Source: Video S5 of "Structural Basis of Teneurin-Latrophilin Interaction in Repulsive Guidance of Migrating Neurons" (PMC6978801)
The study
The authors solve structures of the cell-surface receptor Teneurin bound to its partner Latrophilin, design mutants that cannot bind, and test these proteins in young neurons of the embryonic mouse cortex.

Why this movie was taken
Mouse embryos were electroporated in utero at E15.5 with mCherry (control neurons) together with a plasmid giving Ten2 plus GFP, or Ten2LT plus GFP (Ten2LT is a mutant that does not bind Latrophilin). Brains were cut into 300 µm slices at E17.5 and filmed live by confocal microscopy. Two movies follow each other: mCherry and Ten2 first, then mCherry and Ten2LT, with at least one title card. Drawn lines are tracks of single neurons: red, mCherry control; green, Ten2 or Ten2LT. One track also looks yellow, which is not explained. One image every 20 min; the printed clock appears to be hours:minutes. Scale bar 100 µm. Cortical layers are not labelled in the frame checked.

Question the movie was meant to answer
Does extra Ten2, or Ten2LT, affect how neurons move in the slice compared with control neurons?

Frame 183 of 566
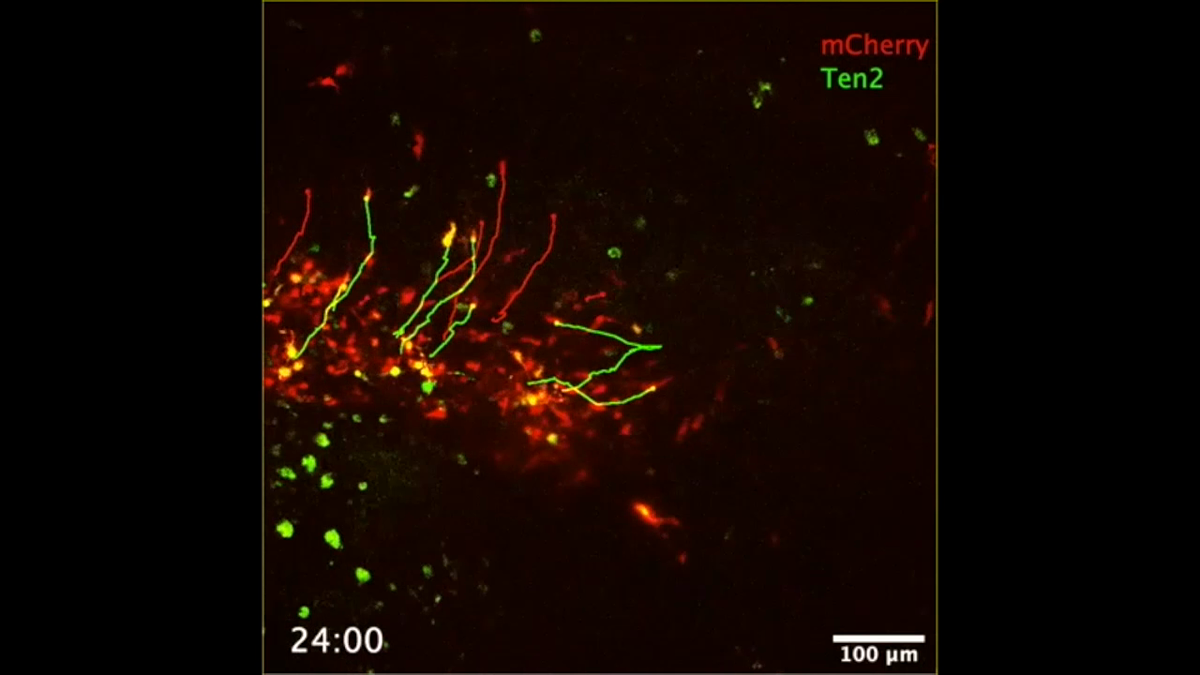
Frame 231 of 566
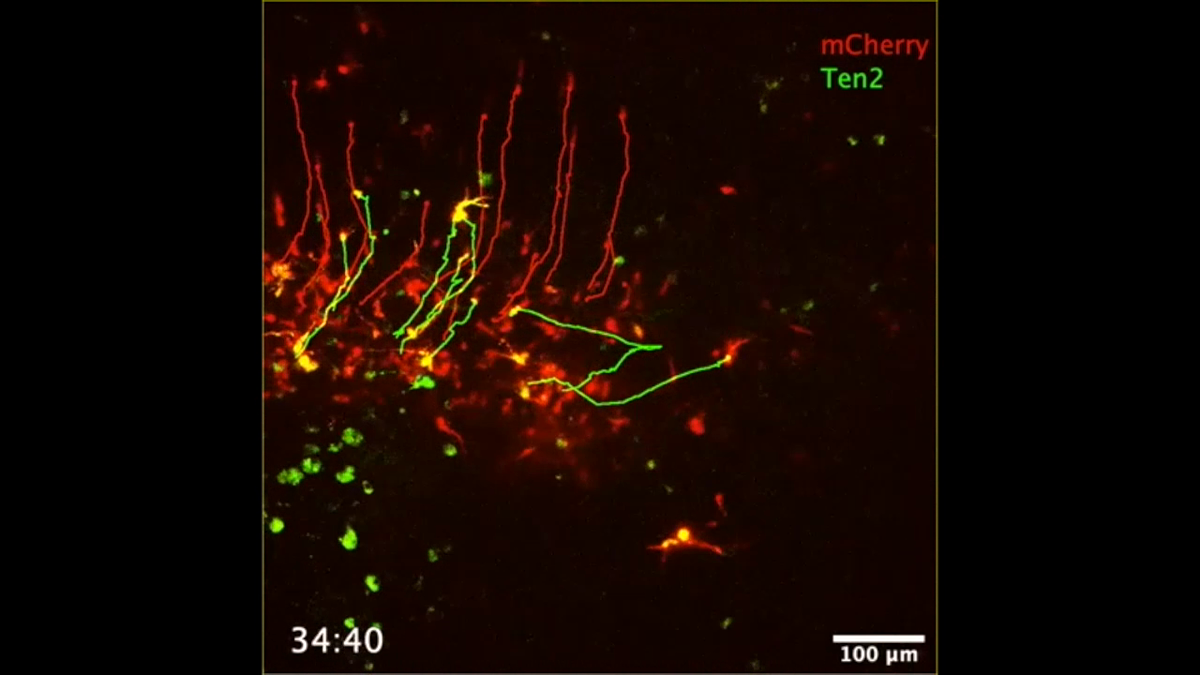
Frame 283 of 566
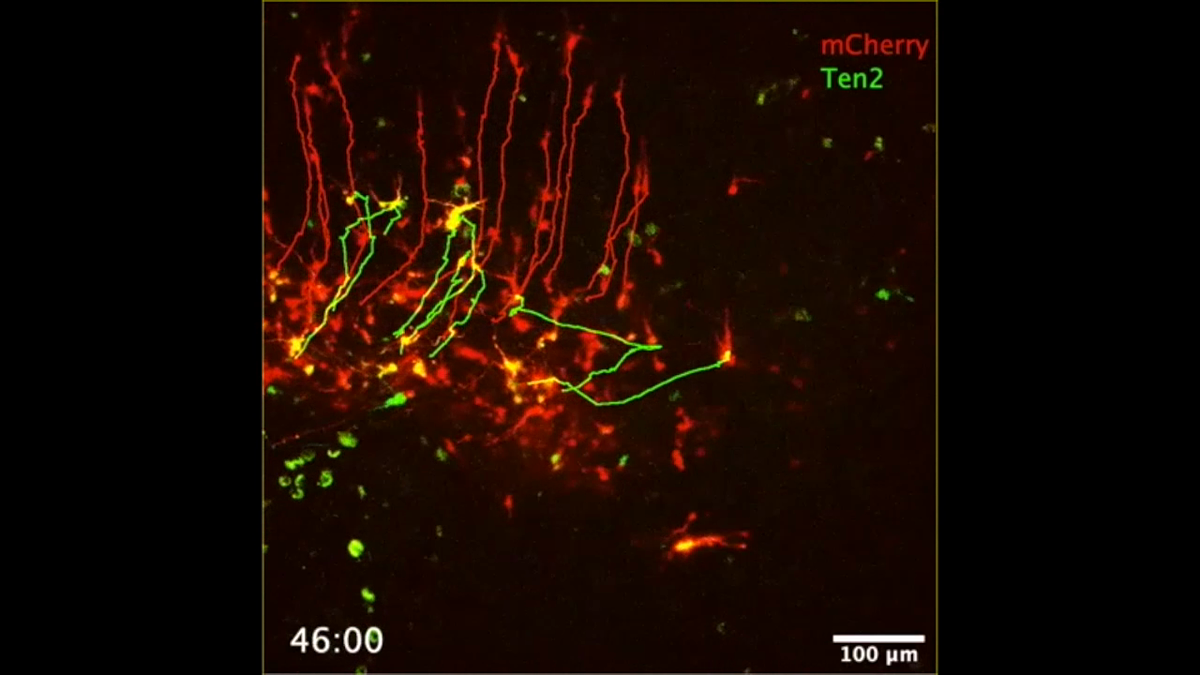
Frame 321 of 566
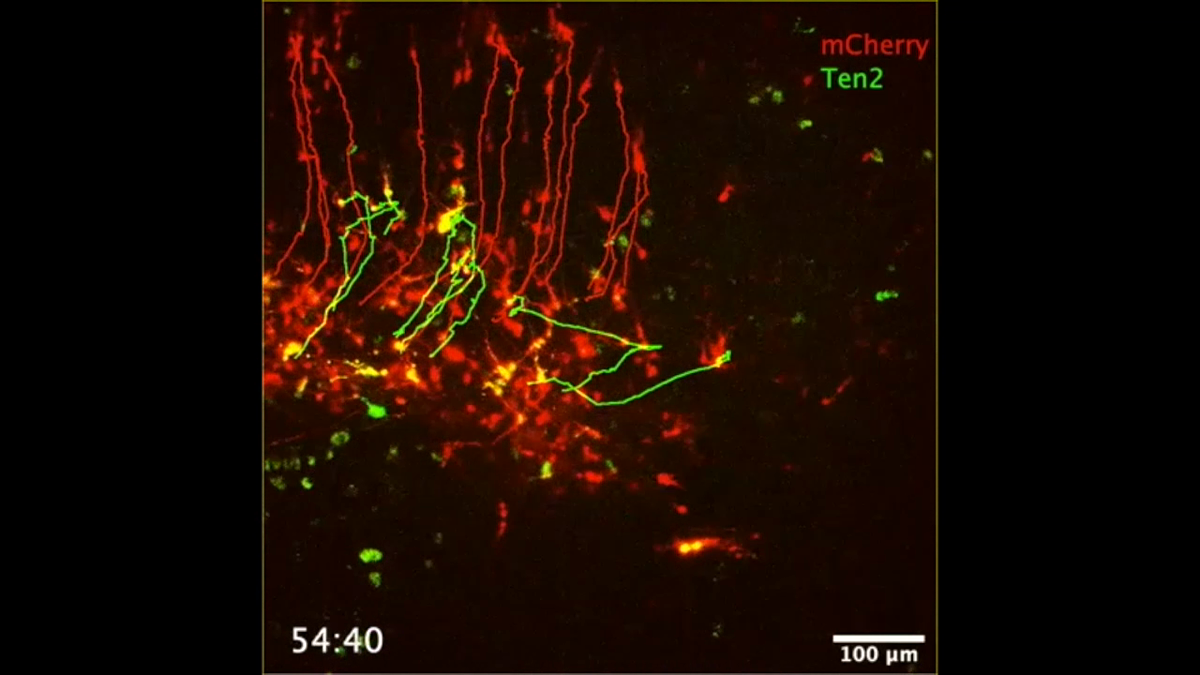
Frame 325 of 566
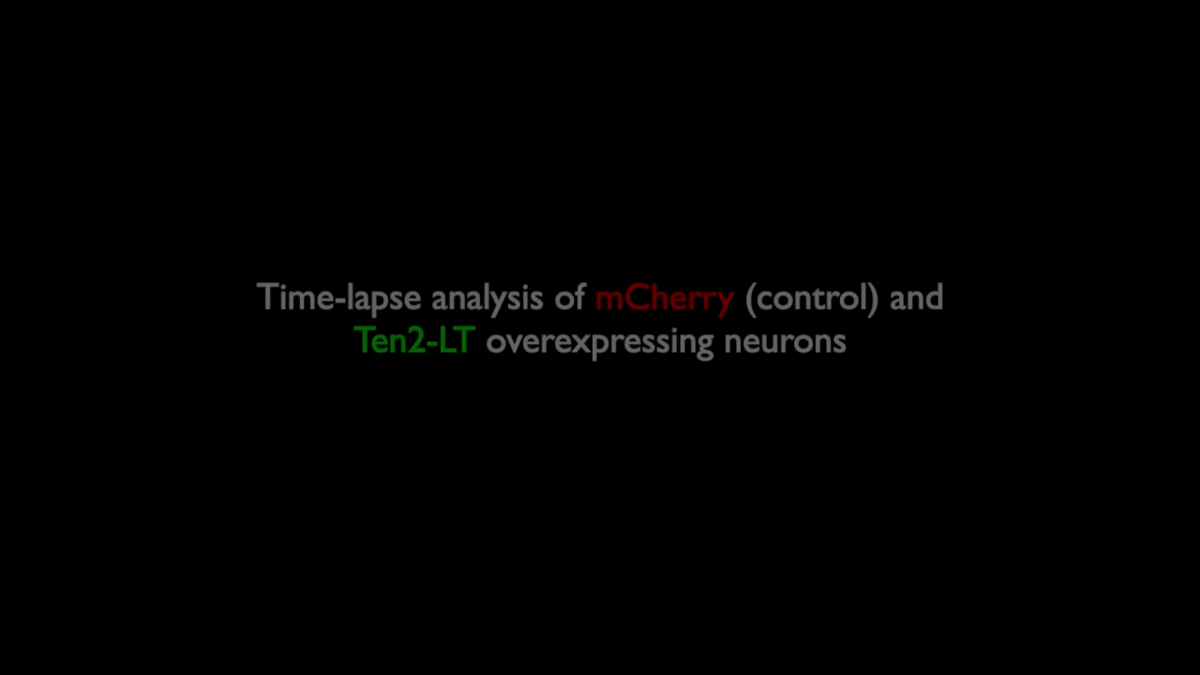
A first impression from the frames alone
Two Ten2 neurons meet, stay together, grow long opposed sideways branches, then withdraw them without climbing. Seen: a smaller Ten2 neuron stops beside a brighter one and its track ends on that soma at about 30:40. Long branches parallel to the layers then grow from the pair, first on one side and later on the other. They shorten between about 48:00 and 51:40, and one short pia-directed process follows. Neither soma resumes climbing. Known: Ten2-expressing cells aggregate in culture. Inference: contact may switch the pair from bipolar migration to branching, as in settling or early differentiation.

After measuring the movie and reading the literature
Paired Ten2 neurons branch sideways, then retract
In one of two Ten2 neuron pairs that came together, a stalled bright neuron grew and withdrew long sideways branches, but an unpaired Ten2 neuron and an unjoined mutant neuron also branched sideways and the other pair did not follow the sequence, so contact cannot be credited with the branching.

The deciding tests, 3D contact, depth-matched single cells and a mutant lacking only Ten2-Ten2 binding, cannot be run on this movie. What follows rests on one pair, one comparison pair and two single cells.

The event is real in outline. A very bright Ten2 neuron climbs to just below the cortical plate, with a dimmer Ten2 neuron about 22 µm to its side. A red bridge between them strengthens from about 28 h to 30.4 h. At 30.7 h the dim spot vanishes and its track jumps onto the bright soma. The right branch then grows from 14 to about 46 µm, a left branch reaches 35-37 µm, and both are short again at 48.7 h. The soma does not climb again.

Three details differ from the first report. The bright cell had paused with a forked tip from 24.7 h, six hours before joining, then made one last upward move. Retraction is mostly abrupt. And "pair" after 30.7 h rests on a manual track: the blob is saturated and shows no added soma, though Fig. 6E draws two endpoints there.

The claim that contact switches migration to branching is not supported. One unpaired Ten2 cell makes opposed horizontal processes of 34-41 and 22-32 µm, and one unjoined Ten2LT neuron keeps shorter two-sided processes for hours. The sequence appears in 1 of 2 Ten2 pairs. In the other, two somata meet at 44 h and lie side by side to 52 h, with pia-directed processes, before one moves up about 12 µm. Against my reading: pair 1's stop and branch growth do follow joining within two hours, pair 2 also paused about 8 h, and the single cells are not matched for layer. A weak contact effect is not excluded.

The ordinary account is process extension and retraction by a stalled neuron, as known for multipolar intermediate-zone neurons (PMC4231986) and seen in a control neuron in Fig. 4D. The stall itself is the paper's result (Fig. 6).

The adhesion premise is mixed: the source authors say their constructs do not promote homophilic interaction, while the 2026 follow-up reports aggregation by Ten2 isoforms and loss of both binding modes in LT. Ending near a like cell occurs in about 4 of 9-10 drawn Ten2 tracks and at least 2 of about 12 mutant tracks, too few to separate. One clear sideways approach onto another Ten2 neuron remains as a lead; its cause is untested.

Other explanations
A) Contact-driven switch from migration to branching (first reader), about 12%. For: timing in 1 pair; pair 2 also paused about 8 h. Against: earlier pause and fork; 2 cells branch without joining; pair 2 grows pia-directed, not lateral, processes and one member moves up.
B) Overlap or tracking: cells at different depths, or the dim cell faded and the manual track was clicked onto the brighter soma, about 18%. For: Fiji Manual Tracking on 300 µm slices; one 13-16 px (about 14-18 µm) jump; no area step; saturation. Against: the growing red bridge; Fig. 6E draws two endpoints side by side there.
C) Ten2-Ten2 adhesion holds pairs without instructing branching; can coexist with the best explanation, no separate probability. For: the 2026 follow-up reports aggregation by Ten2 isoforms with either insert. Against: the source paper says its constructs do not promote homophilic interaction, and Ten2LT neurons also converge.
D) Slice decline causing the joint retraction after 48 h, about 5% as the full account; not tested.

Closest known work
Nearest: PMC4231986 (opened, passages): IZ multipolar neurons extend and retract processes in different directions and move sideways. Same behaviour; not Ten2 pairs.
PMC6978801 (opened): same movie; reports the Ten2 stall, and transient leading-process branching of control neurons on fibres; no pair described in the passages found.
PMC13269823 (opened, passages): Ten4 overexpression leaves neurons in the IZ, partly rescued by blocking Ten-Ten (about 24%) or Ten-Lphn (about 65%) binding; Ten2 isoforms aggregate cells; LT abolishes both kinds of aggregation, so Ten2LT may not be a Latrophilin-only control. Differs: Ten4 in vivo at fixed stages; no pair time-lapse in the passages read.
PMC7527468 (opened, passages): review citing branched leading processes (Martínez-Martínez 2019, not opened) and IZ aggregates with delayed migration under FLRT3 overexpression.
Left as new: only the description of two Ten2 pairs coming together in a slice, with no shown mechanism.

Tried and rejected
Blob area as a test for a second soma: no step, but saturated, so uninformative. Drift by phase correlation: 2-3 px, biased low. First lateral-reach threshold missed most of the left branch; replaced by a row profile, which itself drops at 44.7-45.3 h. Pair 2 first read as fusing and separating: on closer view the somata only lie side by side, so that was narrowed. Ten2LT pair as a negative control: tracks converge at about 27-29 h, then one moves on and the other stops, so convergence is not special to Ten2. Ten2 versus Ten2LT pairing count by eye: too few to tell apart. The clock labels on the mutant panels in a check count from the Ten2 start and are wrong; a check and 21 times are used. Video S2: no Ten2 pairs. Searches found no direct precedent for contact-induced stop or branching.

